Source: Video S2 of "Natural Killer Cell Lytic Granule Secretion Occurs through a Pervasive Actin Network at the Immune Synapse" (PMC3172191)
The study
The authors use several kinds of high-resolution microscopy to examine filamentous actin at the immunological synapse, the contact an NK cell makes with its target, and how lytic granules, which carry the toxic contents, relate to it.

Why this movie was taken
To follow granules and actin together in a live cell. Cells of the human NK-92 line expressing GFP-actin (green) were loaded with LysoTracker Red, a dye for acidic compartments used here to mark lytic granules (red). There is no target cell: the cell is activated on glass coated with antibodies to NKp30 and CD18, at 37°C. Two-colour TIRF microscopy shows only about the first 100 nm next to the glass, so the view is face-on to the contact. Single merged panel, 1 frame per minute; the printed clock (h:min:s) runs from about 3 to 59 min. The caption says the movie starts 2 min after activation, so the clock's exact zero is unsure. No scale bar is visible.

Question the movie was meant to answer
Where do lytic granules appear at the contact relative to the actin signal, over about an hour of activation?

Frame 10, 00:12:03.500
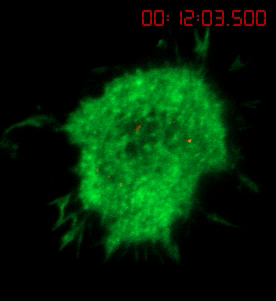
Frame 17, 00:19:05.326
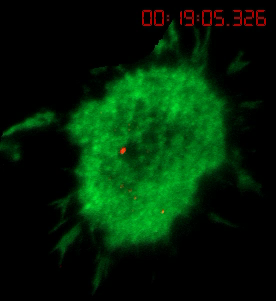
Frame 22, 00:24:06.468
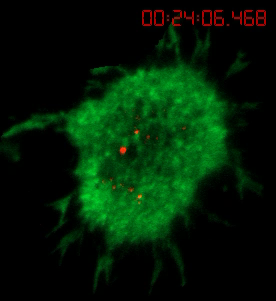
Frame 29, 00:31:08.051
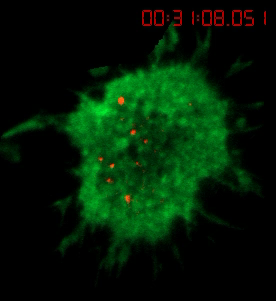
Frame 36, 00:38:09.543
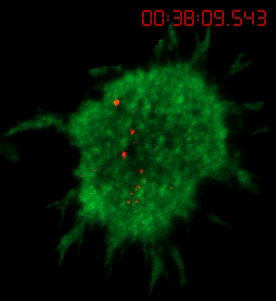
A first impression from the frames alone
One fixed actin gap stays empty while compartments visit different points around its rim. Seen: the largest gap keeps its place for the hour without clearly holding a compartment. Its border is occupied on the side toward the advancing lobes' flank for about 14 to 25 min, next to a bordering strand at 27 min, and at a noticeably different point of the rim at 33, 38, 46 and 51 min. A compartment at 11 min touched yet another part. So this is not one docking spot being reused exactly. Inference: the rim itself, perhaps its filaments, motors or membrane curvature, catches compartments. Alternatively the gap is a place where membrane stands off the glass and hides compartments inside it.

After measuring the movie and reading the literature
Fixed actin gap stays empty; rim-capture unproven
In the one cell filmed, a gap nearly 2 micrometres wide in the actin layer keeps its place for about 50 minutes with no acidic compartment seen inside it, but the seven visits beside it all lie on one side and are not reliably more than chance would put there.

First, what fails: the test the rim claim needs, occupancy above chance, did not hold up, and its cause cannot be tested here. Everything below rests on 1 cell and 7 visits.

A natural killer cell spread on activating glass is lined by a carpet of actin, through which its acidic granules must approach the membrane. The first reader noticed one large hole that stays put, stays empty, and has compartments stopping at different points of its edge.

The hole is real. It is the deepest actin minimum of the contact in 47 of 49 frames from frame 9, its centre wanders by about 1 px, and its place is already set in the first frames. It measures about 2 um across. No visit falls within 6 px of its centre at any threshold, but only about one was expected there by area.

The rim claim needs correcting. All seven visits lie on the northern to south-western side (Rayleigh p=0.018). Three of the four late times the reader listed share one site to about 2 px; the fourth, frame 36, lies between it and the early western site. So a place is reused. At one frame per minute these could be one compartment moving in and out of the thin illuminated layer. Visits are about 1.7 times chance, P=0.08-0.12, and this comes and goes with settings. The frame-count excess is mostly one compartment that sat for 15 frames. The next three deepest gaps have 0-2 rim visits. In the reader's favour, only 2-3% of other centres combine so busy a rim with an empty middle, and no arrival of 59 chose the darkest 5% of actin.

What makes the hole is untested. Membrane lifted off the glass would dim actin and hide compartments at once; a later NK-92 study using interference reflection warns of such false depletion (PMC5835143). A true clearing, or a non-acidic organelle, is possible. A fixed deep gap also occurs in Video S1, but none of the three movies opened pairs actin with LysoTracker.

The source paper has most of this. It says granules in this movie do not necessarily appear in actin voids, and its supplement boxes what appears to be this gap at 30 min; it says most troughs hardly change over minutes. I did not find this gap followed for an hour or its rim mapped. Docking machinery at borders of actin cages is described in chromaffin cells.

Verdict: gap confirmed; emptiness seen but weak evidence; 'different points' partly right; rim capture undecided. A membrane dye or interference reflection, faster frames and many cells would settle it.

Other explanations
1. Membrane stands off the glass at the gap and hides both actin and compartments (about 30% as main cause; compatible with the best explanation). For: in TIRF, lift-off dims every label; the place is fixed from the start; PMC5835143 says uneven NK membrane topography, seen by IRM, gives artefactual F-actin-depleted areas. Against: GFP there is not zero, and the gap deepens gradually over about the first 9 frames. No direct test possible.
2. True rim capture by filaments, motors or curvature (about 10%). For: the joint rim-busy, centre-empty score (2-3% of centres), a 15-frame stay, one-sided clustering while visits farther out (13-25 px) are even around the gap (4, 5, 3, 3 by quadrant). Against: enrichment not robust, other deep gaps lack it, radius not constant frame by frame, longer stays away from this gap (19, 20 and 31 frames).
3. A non-acidic organelle excluding both signals: untested.
4. Channel misregistration: unlikely, needing about 1.1 um in one constant direction, whereas visits point N, W and SW. The stacked actin at 250 spots does show a shallow dip (0.85) at and just up-right of the spot, plus a brighter lower-left side; overlay and the long-staying spots contribute, so a small offset is not excluded.
5. Merge overlay: bright red hides green beneath; actin under a bright spot cannot be read.
6. Drift: residual shift 1.8 px at frame 9 and about 1 px or less after.

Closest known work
Nearest: PMC3172191 (source, opened): appears to plot this gap at 30 min, says granules of this movie need not be in voids and contact actin. Left as new: only its persistence through this movie and the one-sided visits, in 1 cell.
PMC5835143 (opened): NK-92 live super-resolution. Same: micrometre-scale architecture stable, clearances persist, granule arrival independent of clearance formation; also warns that membrane topography mimics F-actin depletion. Differs: granules come into granule-sized clearances, not the rim of a large gap.
PMC3172219 (passages): granules dock in domains where the actin mesh opens; no hour-long avoided gap in the passages read.
PMC5995607 (passages): normal granules fit actin openings, giant ones sit above filaments.
PMC5748413 and PMC6190647 (passages): chromaffin cells; SNAREs and calcium channels at borders of F-actin cages, vesicles linked to F-actin borders. Same idea, another cell type.
PMC3376059 (dual-channel STED of granules on filaments): not in the open collection, unread.

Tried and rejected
Rim test by binomial expectation in two zones, by annulus at other centres, and across 5 thresholds x 2 linking rules x 3 annuli: not robust. Joint rim-busy/centre-empty score favours the reader (2-3% of centres) but is post hoc. Frame-weighted enrichment rejected as pseudo-replication of one compartment. Comparison with other gaps: next three deepest have 1, 0, 2 rim visits; two shallow dips have 6 and 7, with visits inside too. Misregistration sought by stacking actin around spots; a shallow dip remains, partly overlay. Pre-arrival actin. pHluorin against actin in S5: bleaching and early saturation make it uninformative here. Rayleigh test was not repeated with looser linking or against an uneven background.

